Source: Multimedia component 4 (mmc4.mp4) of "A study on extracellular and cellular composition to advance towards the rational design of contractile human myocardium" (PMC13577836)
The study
The authors make human engineered cardiac tissues by casting cardiomyocytes and cardiac fibroblasts, both derived from human induced pluripotent stem cells (line ESi007-A), in a hydrogel on a printed polycaprolactone fibre scaffold with hexagonal pores. They compare two hydrogels, fibrin and gelatin-methacryloyl (GelMA), and later several cell ratios.

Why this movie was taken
It probably belongs to the hydrogel comparison, in which cardiomyocytes and fibroblasts were mixed 9:1 on 35-layer scaffolds. Whether this construct is fibrin or GelMA is not certain. Videos 1 and 2 are at 2 weeks of culture; the age in videos 3 and 4 is not clearly stated. One panel shows a whole construct in ordinary colour imaging, with no fluorescent marker mentioned. Scaffolds were cut with an 8 mm punch. No clock, frame interval or scale bar is given.

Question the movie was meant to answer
Does the construct move during culture, and if so, how much, how often, and how is the movement distributed across it?

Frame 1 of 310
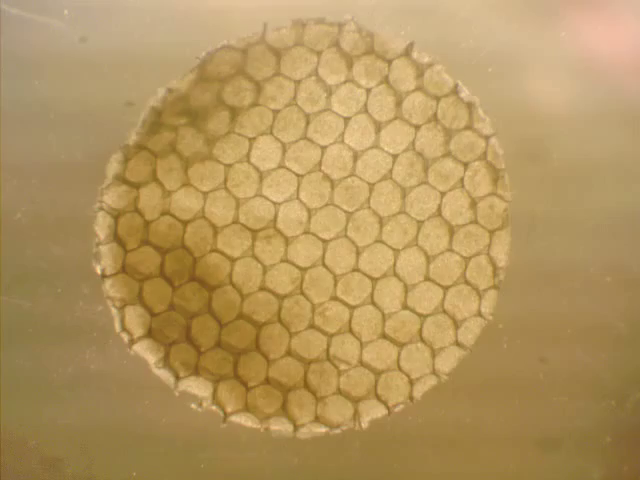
This is a disc of engineered human heart muscle, in which cardiomyocytes and cardiac fibroblasts, probably mixed 9:1, share a hydrogel held by a polycaprolactone fibre lattice. In such tissues, immature iPSC-derived cardiomyocytes often depolarise spontaneously; calcium enters, triggers further release from the sarcoplasmic reticulum, and drives actomyosin shortening. Gap junctions can pass excitation from cell to cell, while fibroblasts bind and remodel the matrix and help transmit force. The fibre walls would bend under that pull and spring back as the cells relax, so the lattice can act as a built-in strain gauge. The movie tests whether enough cells contract together to move the whole construct.

Here the disc is intact and roughly round, and cloudy material occupies nearly all the pores, with no obvious empty ones, so the cell-laden gel appears to be retained out to the cut rim. Many pores look rounded rather than sharply hexagonal, probably because gel and cells gather in the corners, perhaps with some compaction. One flank is darker, which could mean denser or thicker tissue, a tilted disc or simply uneven lighting. Individual cells are not resolved, and one frame cannot show whether the muscle is resting, contracting or not beating at all.

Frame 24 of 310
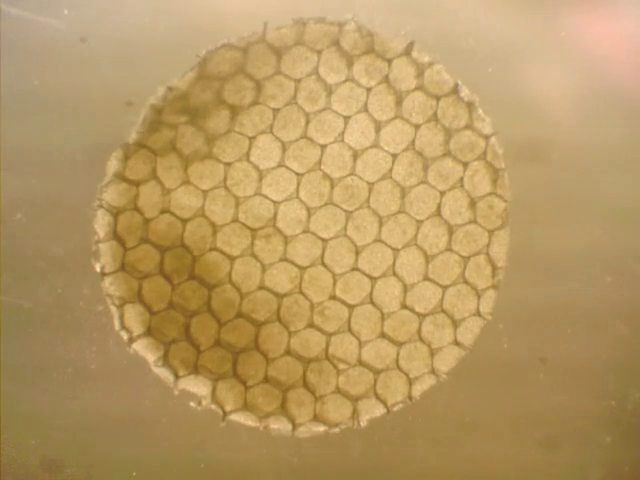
The muscle is beating, weakly but as a whole. Twice in this stretch, near frames 10 and 24, the disc draws in by roughly 0.3% of its area and swings toward the darker flank; after the first pull it springs back within a few frames, and the last frame catches the second at its height. Pull followed by recoil is what cardiomyocytes sharing one excitation would produce: calcium-triggered shortening bends the fibre walls, then relaxation lets walls and gel return.

Each stroke carries the darker flank and its rim about 3% of a pore spacing, while the rim diagonally opposite hardly moves, so the disc pivots as it contracts and is not firmly held. The strain is so small because stiff fibre walls, and perhaps immature cells, allow little shortening. Other human heart tissues cast in fibrin beat spontaneously and regularly (PMC3197640); two beats here do not yet establish a rhythm.

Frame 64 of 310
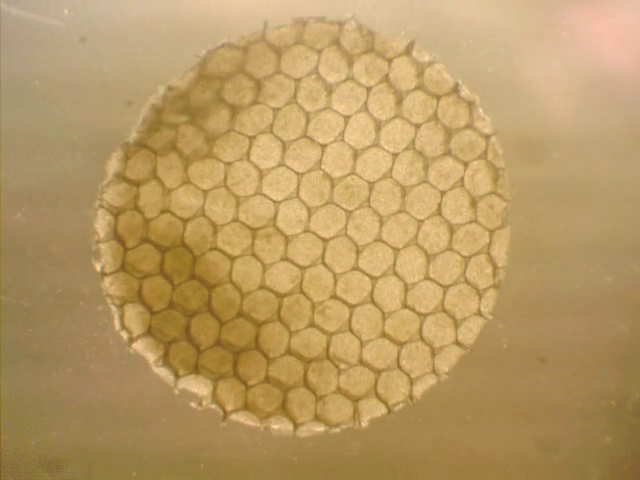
The muscle settles into a rhythm. It relaxes from the pull that ended the previous stretch, contracts again near frames 44 and 60, and is relaxed once more at frame 64. Each beat draws the disc in by about 0.3–0.4% of its area over some five frames and releases it about as fast, so the spacing between contractions is 16–20 frames. Such regularity suggests a pacemaking group of cardiomyocytes whose excitation reaches much of the construct, probably through gap junctions.

The recoil is not quite complete. By frame 64 the resting disc, rim included, lies a few per cent of a pore spacing farther along the darker flank toward its other shaded shoulder, and has turned slightly. The disc therefore creeps over its support as it beats. Its relaxed size is unchanged, so there is no lasting compaction on this time scale, as expected if fibroblast remodelling takes hours to days.

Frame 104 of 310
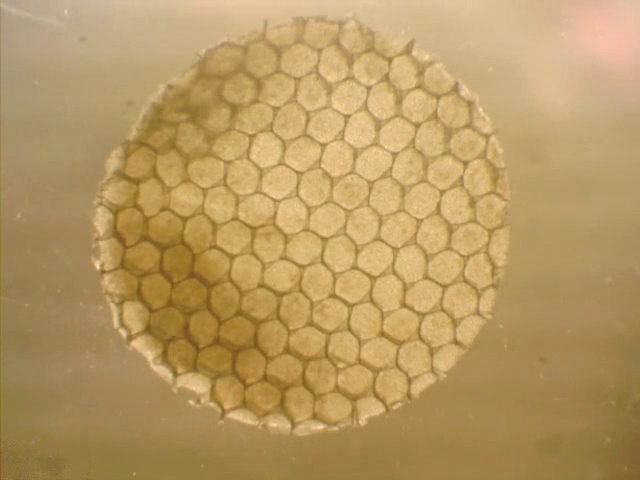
The muscle keeps beating at the same pace, with pulls peaking near frames 74 and 90 and a third under way at frame 104. At each one the lattice converges while the whole disc swings along the darker flank toward its other shaded shoulder, and most of that swing reverses within about five frames. Convergence in both directions within the plane favours active shortening, because a simple tilt would narrow the disc along one axis only.

The last frame, compared with frame 64, therefore mixes two things: an unfinished contraction and the slow creep of the whole disc. The pores of the darker flank lie about 6% of a pore spacing farther along and those of the opposite side less than that; the cut rim travels with them, so this is not an inner patch pulling against a fixed edge. Between the beats the disc stays nearly still, which suggests that imperfect recoil after each contraction, and not a steady current in the medium, is what moves it.

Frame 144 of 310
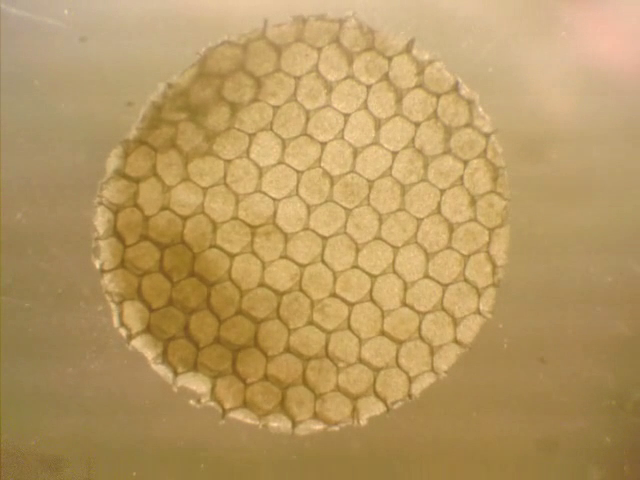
The muscle contracts three more times, near frames 106, 120 and 138, and is relaxed at frame 144. The apparent easing back of the pores at the end is real recoil: with calcium cleared and cross-bridges detached, the bent walls and stretched gel reopen the lattice, and its area returns to the relaxed value. Beat spacing remains 14–18 frames, and each contraction again takes up a few tenths of a per cent of the disc's area.

Under this back-and-forth the resting disc continues its slow advance. Even relaxed at frame 144, the darker flank lies about 2% of a pore spacing farther along toward the other shaded shoulder than it did mid-pull at frame 104, so recoil has not taken it back to where it started. Each contraction probably loosens the disc's grip on its support a little and lets it settle in a new place. No wave of narrowing can be followed across the pores; at this sampling the contraction looks simultaneous over the disc.

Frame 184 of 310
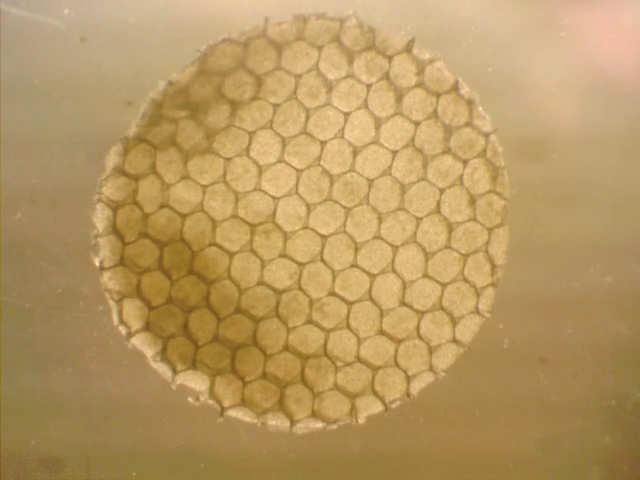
The muscle beats three times here, near frames 152, 168 and 184, so the shift seen at the end is the height of a contraction and not a single twitch after a silent stretch. The first two pulls are each followed by prompt recoil, the sign of a true beat; the third has not yet had time to release. Their even spacing of about 16 frames points to one dominant pacemaker site, with the excitation reaching coupled cardiomyocytes across the lattice.

By the last frame the darker flank lies about 6% of a pore spacing beyond its place at frame 144, the opposite side only a third as far. Part of this is the current stroke and part the continuing creep and turn of the whole disc, rim included. The pore shapes barely change because the whole shortening is only about 0.2% of the diameter, spread across many pores.

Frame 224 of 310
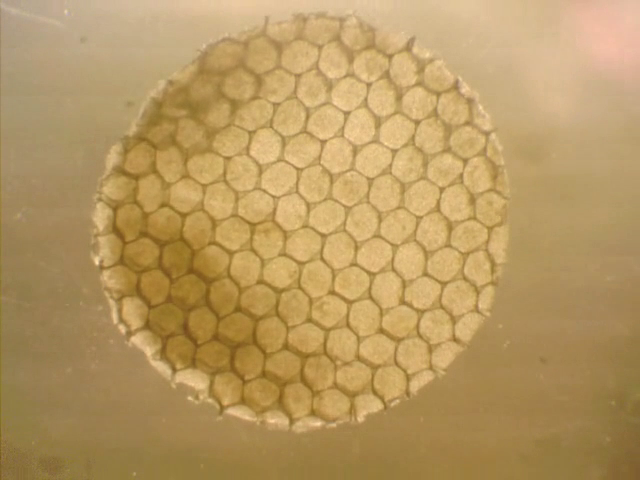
The muscle releases the pull that ended the last stretch and contracts again near frames 194, 206 and 224. The rhythm is less even here: the second of these pulls comes early and is the weakest so far, shrinking the disc by less than 0.2% of its area, and the next follows after a longer gap. An early beat could find calcium stores not fully refilled and so develop less force, but only one such beat is seen, and the sampling leaves a couple of frames' doubt in each interval.

The last frame lies at or just after the height of a contraction. The disc, rim included, has also crept farther in its usual direction, so the larger distance of the pores from their starting place is not local shortening against a fixed edge. Between beats the relaxed area returns to the same value, so the tissue loses no length and undergoes no compaction.

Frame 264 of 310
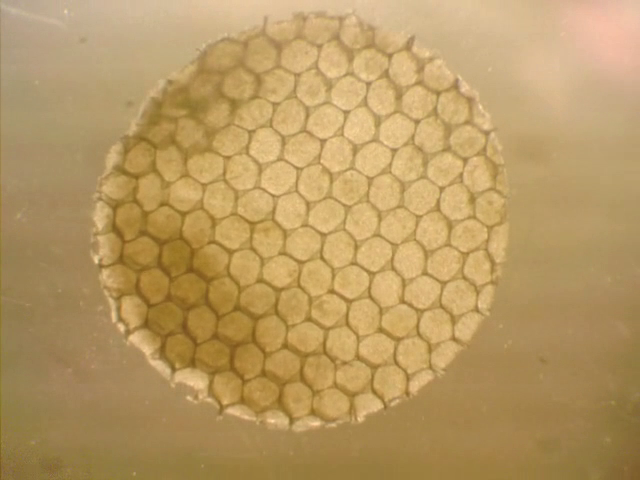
The muscle relaxes from the pull it was making at frame 224 and then contracts twice more, near frames 240 and 258. The first is a clean beat: the lattice draws in, the disc swings along the darker flank, and both reverse within a few frames. After the second the disc recoils sharply by about frame 260, and by frame 264 part of the swing has returned, either a small rebound in the elastic walls or tracking noise.

The return of the pores after each pull is thus elastic recoil as the cardiomyocytes relax, and the resting position can be recognised as the one to which the area reopens. That position has itself moved on, by roughly 3% of a pore spacing in the centre over this stretch, because the whole disc keeps advancing and turning a little. The steady interval of 16–18 frames suggests that the same pacemaking group remains in control.

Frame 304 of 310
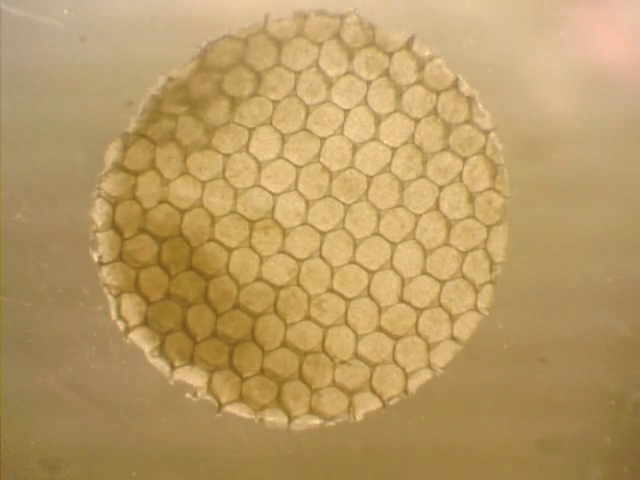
The muscle contracts near frames 272, 284 and 302, and frame 304 catches the disc still displaced by the last of these pulls. After the first, recoil is prompt. After the second, the lattice seems to reopen before the disc swings back, which it does only by about frame 294; the relaxed tissue may have rested briefly in the place to which the contraction dragged it.

This is the likely mechanism of the creep seen throughout. Each beat drags the disc toward the other shaded shoulder, recoil returns most but not all of it, and the disc advances by about 1% of a pore spacing per beat. Across the movie the muscle has now made about 20 contractions, averaging one every 15 frames, each taking up 0.3–0.4% of the area. Shortening is strongest in the darker flank and the side adjoining it, and weaker toward the diagonally opposite rim. With no frame interval the rate cannot be given in beats per minute, and force cannot be read without the stiffness of the lattice.

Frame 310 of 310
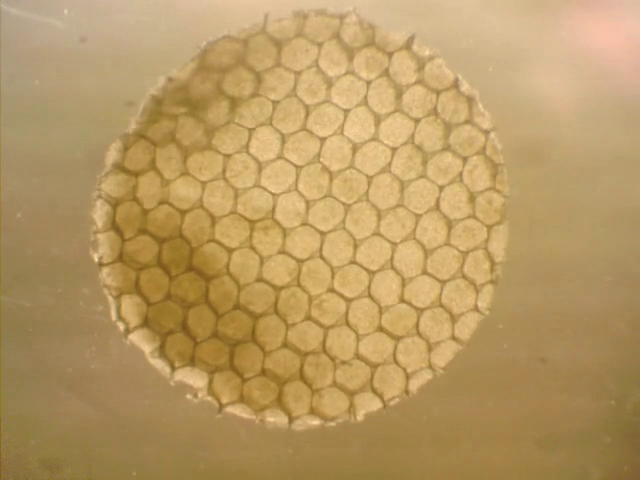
The muscle relaxes. Between frames 304 and 306 the disc swings back by nearly the amount it moved in the last pull, the lattice reopens to its usual relaxed area, and it then holds still to the end. This is the elastic recoil expected when calcium is cleared and the cardiomyocytes stop pulling on the fibre walls.

No new contraction starts in these few frames, as expected, since beats have come about 15 frames apart. The tissue ends the recording at the size at which it began, but shifted and turned by slightly less than one degree. The pull-and-recoil cycle supports beating muscle over passive flexing; a recording with contraction blocked, or calcium imaging, would confirm it.

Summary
In this engineered heart muscle, cardiomyocytes and fibroblasts share a gel held by a fibre lattice, and the tissue beats throughout the movie. About 20 times in 310 frames the lattice draws in and the disc swings along its darker flank, then recoils. A pull takes some five frames and the release about as long. Beats come on average 15 frames apart, mostly 14–18, with an uneven patch near frames 184–206. Each takes up only 0.3–0.4% of the disc's area, about 0.2% of its diameter, which is why no pore visibly narrows. The shortening runs in both directions of the plane, so cardiomyocyte contraction explains it better than tilting.

Beneath the beating, the whole disc, cut rim included, advances steadily and turns by about one degree while the scratch on its support stays put. Most of the advance builds up during beats and little in the rests between them. The relaxed size is the same at the end as at the start, so there is no compaction.

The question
The construct moves, rhythmically and weakly. How much: each beat shifts the most mobile edge and the darker flank by about 3–5% of a pore spacing and shortens the disc by about 0.2%; the slow creep adds up to about a third of a pore spacing in the darker flank and a sixth on the opposite side. How often: about once per 15 frames; no rate per minute can be given without the frame interval. Other human fibrin heart tissues beat 40–70 times a minute (PMC3197640). How distributed: shortening is two to three times stronger in the darker flank and the side adjoining it (about 0.2–0.3%) than toward the diagonally opposite rim (about 0.1%), close to which the disc pivots. Another construct of the study, filmed on a similar stage, beats about half as often per frame and shrinks roughly five times more in area, so this one is mechanically weak. Which hydrogel each contains is not known.

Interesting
1. The muscle ratchets itself across its support. Rests fill about 40% of the time but hold only about 15% of the advance, so the creep belongs mainly to the beats. Probably each contraction slips part of the disc and friction keeps recoil from restoring it fully. I am fairly confident of the link, less of the mechanism. Blocking contraction with blebbistatin should stop both motions; if medium flow contributes, some creep would remain.

2. The darker part of the muscle shortens most. The darkness travels with the pores, and the other construct is dark in a different place under similar light, so it belongs largely to the tissue. Denser or thicker cell layers, perhaps from settling during casting, could give both more absorption and more force. My confidence is moderate, since looser contact with the support there could also allow more movement. Staining nuclei and troponin, and mapping strain with the disc unattached, would separate these.

3. Several cut-edge pores beside the dark flank look much paler than their inner neighbours. The punch may have torn gel away or killed cells there, or the edge may be thinner. My confidence is low to moderate. Live/dead staining and optical sections from rim to centre would show whether cells are missing.

